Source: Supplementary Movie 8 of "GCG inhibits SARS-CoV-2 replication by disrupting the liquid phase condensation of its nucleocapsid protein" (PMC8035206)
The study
The authors ask whether N, the RNA-binding protein that packages the viral genome, undergoes liquid-liquid phase separation (gathering into liquid droplets) with RNA, which parts of the protein matter, and whether chemicals alter this.

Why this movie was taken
It belongs to a set comparing full-length N with truncated versions under the same conditions. This one shows the NTD version (the amino-terminal RNA-binding domain), made in bacteria, purified and fused to the green fluorescent protein mEGFP. There are no cells: 20 µM protein is mixed with 100 ng/µl of a 60-nucleotide viral RNA labelled with Cy5, in a glass-bottom dish. Green is taken to be the mEGFP-tagged protein; whether the Cy5 RNA is also displayed, and in which colour, is not stated. Single panel. The red clock at top right reads hours:minutes:seconds, from 0 to about 31 min, with 32 frames about 1 min apart. No scale bar is visible in the frames supplied.

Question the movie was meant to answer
How does the fluorescence of this N fragment, mixed with viral RNA, look over time, and do any droplets form?

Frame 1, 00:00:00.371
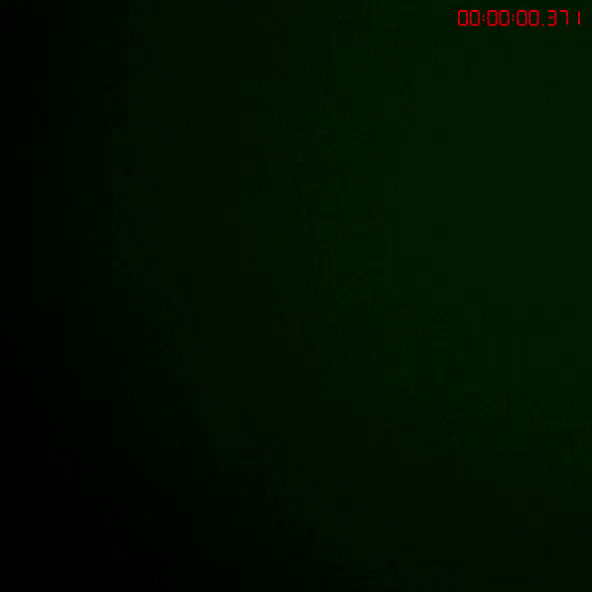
The SARS-CoV-2 nucleocapsid protein packages the viral genome by holding RNA at many points at once. Its folded amino-terminal domain grips RNA through a basic groove, its carboxy-terminal domain dimerises and also binds RNA, and flexible, charged segments link and flank them. From other work, full-length N condenses with RNA into liquid droplets because each molecule offers several weak contacts, so protein and RNA can cross-link into a network. This experiment asks whether the RNA-binding NTD, cut away from the dimerisation domain and carried on mEGFP, which is largely monomeric, can still do that with a 60-nucleotide viral RNA. One RNA could hold several NTDs, but if each NTD cannot bridge to others, the complexes should probably stay small and soluble.

At the start, the NTD appears dispersed in solution: the mEGFP signal is faint and smooth, with no resolvable bright spots or rounded bodies against a dimmer surround. Its gradual fall across the field has no sharp boundary and so does not look like a phase interface; uneven illumination is likely, although incomplete mixing is possible. Binding to RNA cannot be judged, since soluble complexes would look equally diffuse, and clusters below the resolution limit could go unseen.

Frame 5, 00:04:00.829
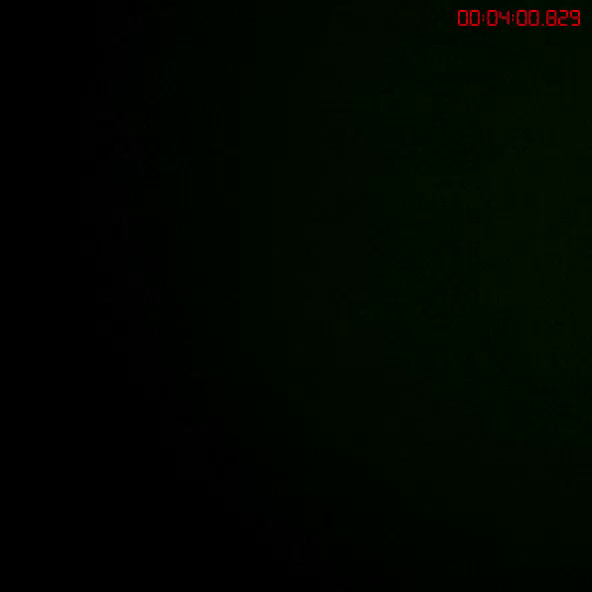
The NTD remains dispersed through the first four minutes: no resolvable mEGFP-rich droplets or clusters appear, although the diffuse signal falls steadily across the whole field, to a little over a third of its starting displayed level. Condensation in the imaged plane should gather protein into bright bodies as the surrounding solution loses it, and only the dimming is seen here. This fits NTD–RNA complexes too poorly cross-linked to form a network, but does not show whether the NTD is binding RNA.

The loss of signal is therefore weak evidence for phase separation. Focus drift, a change in illumination or bleaching could each cause it; bleaching confined to a small spot would be partly refilled, since a soluble protein this size diffuses tens of micrometres within a minute. Protein sticking to the dish is a poor explanation, because a single layer on the glass could probably hold only a few per cent of a 20 µM solution even a tenth of a millimetre deep. Droplets settling out of the focal plane could also deplete the solution, but none is seen. The smooth gradient persists as the signal fades, favouring uneven illumination over local incomplete mixing.

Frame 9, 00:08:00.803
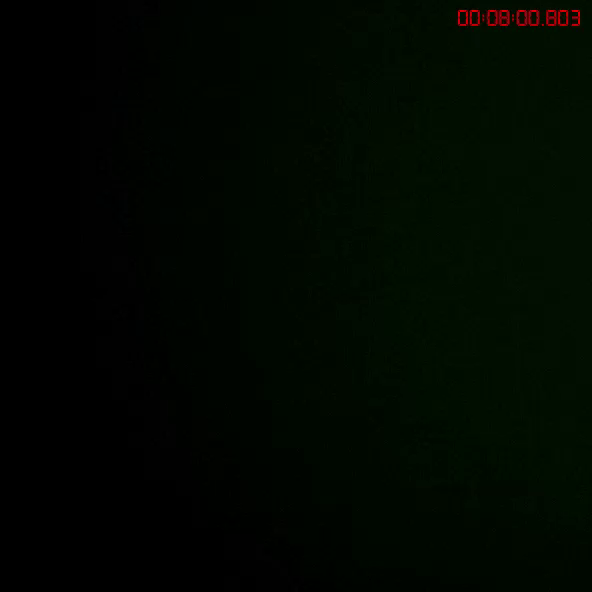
The NTD remains almost entirely dispersed at eight minutes, with no lasting mEGFP-rich droplets. One small, compact bright body does appear at about seven minutes, but it is absent a minute before and a minute after. Protein and RNA condensing throughout the solution should yield many bodies that persist, settle or fuse, so this one is probably a stray aggregate or fluorescent particle drifting through the focal plane; a micrometre-sized particle can diffuse several micrometres in a minute. A short-lived or mobile droplet cannot be excluded, because one frame shows neither its liquidity nor its RNA content.

The diffuse signal has stopped falling and stays roughly level, with a slight rise in the last minute. Continuous bleaching therefore explains the earlier loss less well; a shift in focus or illumination that has come to rest fits better. On the dim side the signal sits almost at the bottom of the display, so faint bodies there could go unseen. The protein left in solution shows no sign of draining into a dense phase.

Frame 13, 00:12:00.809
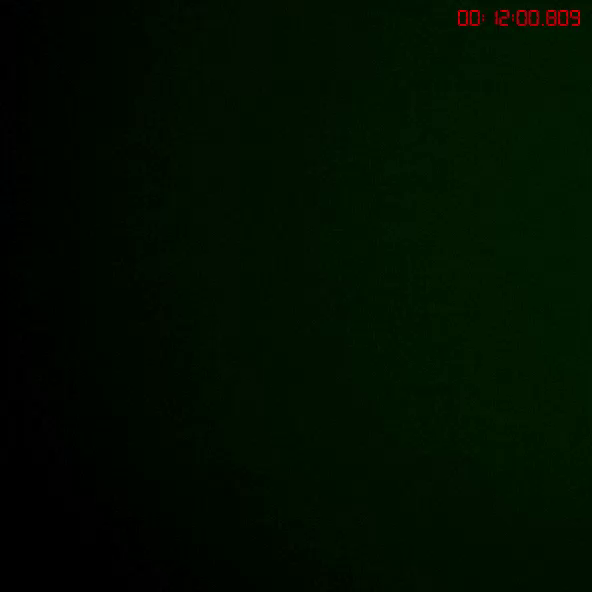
The NTD stays dispersed from eight to twelve minutes, but its diffuse mEGFP signal now climbs steadily across the field, with the same smooth gradient and no mEGFP-rich bodies that last. One very faint, blurred patch at nine minutes is gone a minute later, which again suggests something drifting past rather than a growing dense phase.

The recovery rules out bleaching or irreversible loss to the glass as the sole cause of the earlier dimming: a focal plane moving out of and back into the solution explains both fall and rise more simply. Evaporation would probably concentrate the protein too slowly, and soluble complexes this small do not sediment within minutes. Sub-resolution clusters gathering near the focal plane remain possible, but no graininess supports them. Brightening without partitioning is not condensation, and still says nothing about RNA binding.

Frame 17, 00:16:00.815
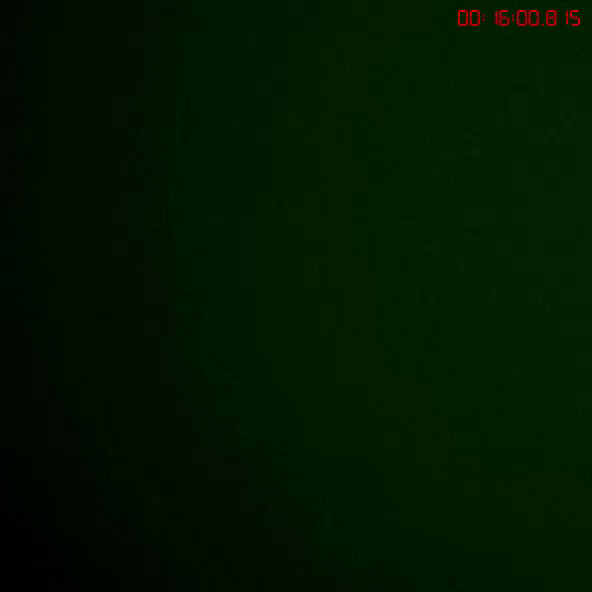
The NTD is still dispersed at sixteen minutes. Its diffuse mEGFP signal rises by about a tenth in the first minute and faster after that, including on the dim side of the field, but no lasting mEGFP-rich body separates from it. If the protein were condensing, bright bodies should grow while the solution between them dimmed. Instead the solution itself brightens smoothly, as expected if the focal plane is still moving back into it.

Two bodies appear at fifteen minutes, one small, compact and fairly bright and one much fainter, well away from it; both are gone a minute later. They bring the visitors to four. Their rarity, without any build-up, still favours a few drifting aggregates or particles, though small mobile droplets remain possible. With more signal now collected, the lack of persistent droplets is somewhat stronger evidence that NTD–RNA contacts are not building a network, whether or not the NTD is binding RNA.

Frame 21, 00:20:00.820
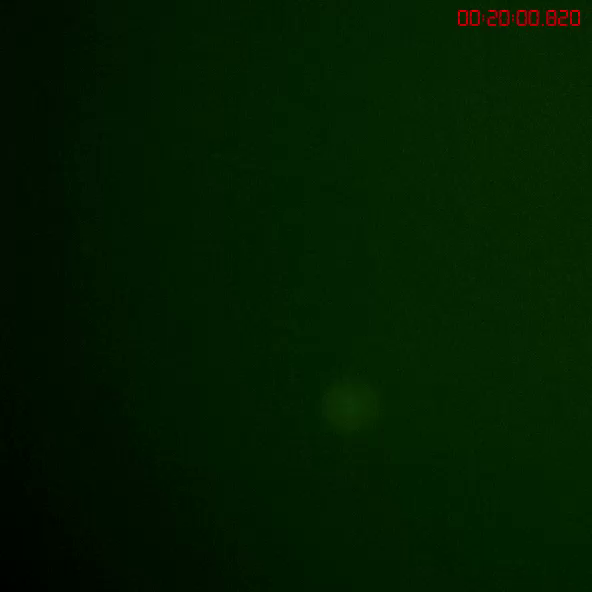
The NTD remains dispersed at twenty minutes: its diffuse mEGFP signal keeps rising smoothly, and the solution shows no sign of being depleted into a dense phase. The rise has now lasted about twelve minutes. A focal plane moving deeper into the solution still fits, but a slow increase in illumination would look the same, so focus drift should be held less firmly than I put it earlier.

A soft-edged round body appears at twenty minutes with no precursor a minute before. Its blur suggests it lies out of focus, so its apparent width may greatly overstate its size. A droplet growing here should have begun as smaller bodies, probably with others nearby; a lone arrival better fits an aggregate or particle drifting in, although a mobile droplet remains possible. Its slight tint does not establish RNA content, since the brightest solution shows a similar shift. Whether it persists, settles or fuses would be more informative.

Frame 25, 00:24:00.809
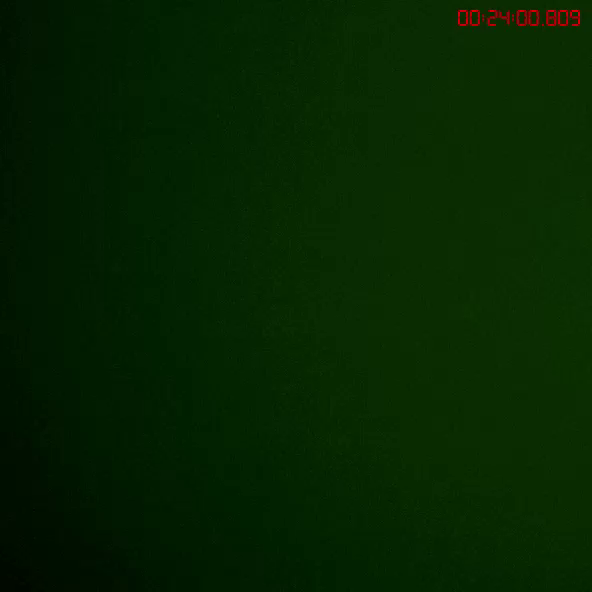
The NTD stays dispersed through twenty-four minutes, and the round body seen at twenty minutes does not persist: it is gone a minute later, without settling or leaving smaller bodies behind. A very faint blurred patch at twenty-one minutes lies well away from it and could be the same body, moved and further out of focus, or another one; a still weaker patch at twenty-two minutes is close to noise. At twenty-three minutes a small, elongated, slightly bent body appears for one frame. Surface tension should round up a small free liquid droplet, so this shape better fits a solid aggregate or fibre, although motion during the exposure could also stretch a round object. Sightings are a little closer together than before, but nothing accumulates.

The diffuse mEGFP signal keeps rising, apart from a pause between twenty-two and twenty-three minutes, so the solution still shows no depletion into a dense phase. The dim side gains as much as the bright side. More protein or stronger illumination should add most where the field is already bright, so unless the display compresses bright values, added background from a shifted focus or a display offset probably contributes. RNA binding remains untested.

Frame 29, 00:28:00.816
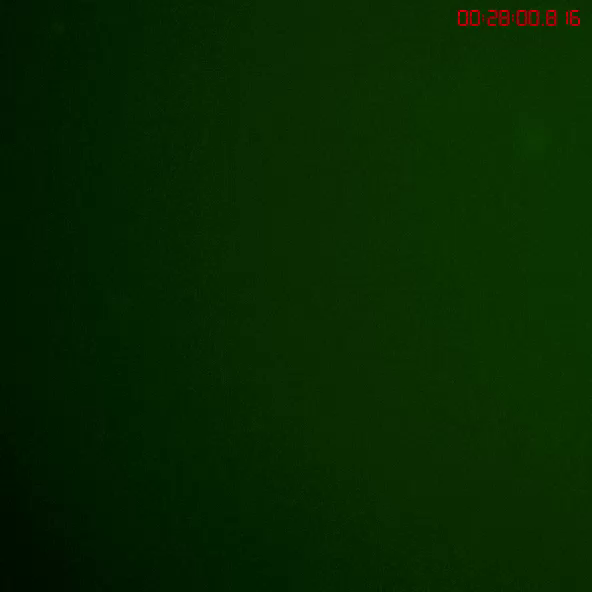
The NTD remains dispersed at twenty-eight minutes, still without an accumulating mEGFP-rich phase. Its diffuse signal is nearly level until twenty-six minutes, rises mainly over the next minute, then changes little. That uneven pace suits a shift in focus or illumination better than evaporation, which should brighten the solution more steadily.

Small faint bodies now turn up in every minute after twenty-four: two at twenty-five, one at the edge of the brighter side at twenty-six, one on the dim side at twenty-seven, and two at twenty-eight. Most last one frame. The dim-side body is the likely exception: a patch of similar brightness lies only about 3% of the field width away a minute later, so it is probably one body that drifted slightly, and its outline changes from elongated to rounder. That is the first sign that a body can stay in view for a minute, though two different ones cannot be excluded. A droplet rounding up or a tumbling aggregate would both look like this. A few mobile droplets remain possible, but drifting aggregates fit at least as well, with no depletion of the solution to suggest widespread condensation.

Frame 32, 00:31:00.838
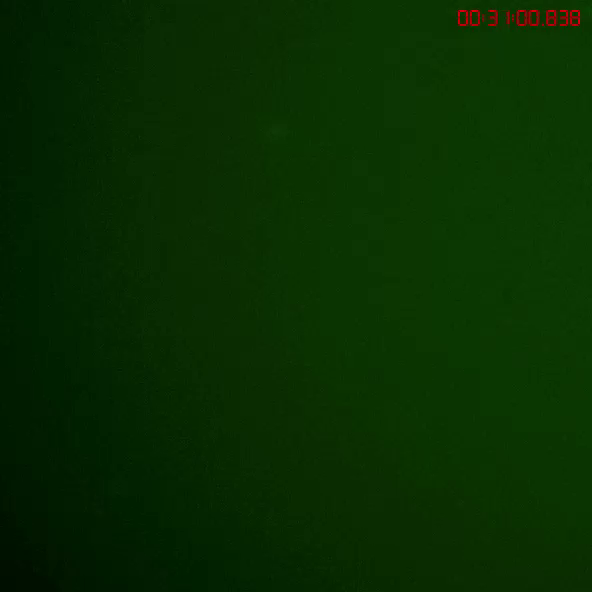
The NTD ends the movie still dispersed: after 31 minutes with viral RNA, no mEGFP-rich body has been seen to grow or fuse, and at most one stayed in view for a minute. The diffuse signal changes little until twenty-nine minutes, then rises to thirty-one, so the solution is not being visibly depleted.

Both bodies seen at twenty-eight minutes are gone a minute later. Faint, blurred bodies appear at thirty and thirty-one minutes in well-separated places; they could be one mover or two. Sightings are clearly commoner in the second half. Slow aggregation, rare small droplets or a shifted focus could do this; stronger signal alone explains it less well, because a patch about as faint was already visible at nine minutes, when the solution was near its dimmest.

Full-length N mixed with the same RNA at the same stated concentrations, in the paper's companion movie, shows droplets from the start that multiply and mostly stay in place from minute to minute. The NTD does nothing comparable, so NTD–RNA contacts alone probably cannot build a droplet-forming network here. That fits other work in which the isolated NTD did not phase separate with a 1,000-nucleotide viral RNA whereas full-length N and the dimerisation domain did (PMC10605006). RNA binding remains untested.

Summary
From other work, full-length N forms liquid droplets with RNA because each molecule offers several weak contacts, so protein and RNA cross-link into a network. The NTD keeps an RNA-binding surface but lacks the dimerisation domain, so its complexes with a 60-nucleotide RNA probably stay small and soluble. Over 31 minutes the mEGFP-tagged NTD stayed dispersed. Its diffuse signal fell during the first four minutes, stayed low until about seven, then rose unevenly until it ended nearly three times its starting displayed brightness. This recovery excludes bleaching as the sole cause of the dimming; shifting focus or illumination is likelier than a change in the protein. Small, mostly faint bodies appeared from about seven minutes and became commoner in the second half, including a round one at 20 minutes and an elongated one at 23. Nearly all lasted a single frame; one on the dim side at 27 minutes was probably still there, slightly moved, at 28. None grew or fused, and the solution showed no depletion into a dense phase. RNA binding could not be judged.

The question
The NTD's fluorescence with viral RNA stays diffuse, dimming and then brightening, and no droplets can be identified. The frames at 0, 8, 16 and 24 minutes show no clear body in a smooth gradient, and the one at 31 minutes adds a single faint, blurred body. The movie argues clearly against widespread formation of lasting, resolvable droplets in the imaged plane under these conditions. The full-length N movie, at the same stated concentrations, sharpens this: its droplets are present from the start, multiply, and mostly stay put between frames. The result agrees with a study in which the isolated NTD did not phase separate with a longer viral RNA (PMC10605006). It cannot exclude rare mobile droplets, clusters below the resolution limit, or droplets outside that plane, and the signal was faintest around six to seven minutes. Which missing region matters is less settled. Here the version lacking the dimerisation domain also stays diffuse, apart from a large irregular body, which supports a need for that domain; but the dimerisation domain alone shows only a couple of late bodies at the field edge, and the version lacking the NTD shows nothing visible. In other work robust droplets needed the dimerisation domain and two disordered segments, but not the folded NTD (PMC7737613).

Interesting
First, transient bodies became commoner in the second half. The NTD may be aggregating slowly or forming rare small droplets, or a shifted focus could reveal existing particles. Stronger signal alone is a weaker explanation, since an equally faint patch was visible at nine minutes; my confidence in a real increase is low to moderate. Imaging stacks every second with locked focus, with and without RNA and with mEGFP alone, would count and track them. Bleaching part of a body and watching for recovery would test liquidity.

Second, the body at 23 minutes was elongated and bent. A small free droplet should round up, so a solid aggregate or fibre is plausible, but one frame cannot exclude motion blur. Short exposures and electron microscopy could tell.

Third, the diffuse signal fell and then exceeded its starting level, and in the second half the dim side gained as much as the bright side. The version lacking the dimerisation domain shows a similar gradient and also brightens, so the rise is not peculiar to the NTD. I am moderately confident it is optical. A free-dye reference and depth scans would test this, while fluorescence anisotropy of the Cy5 RNA would test binding directly.

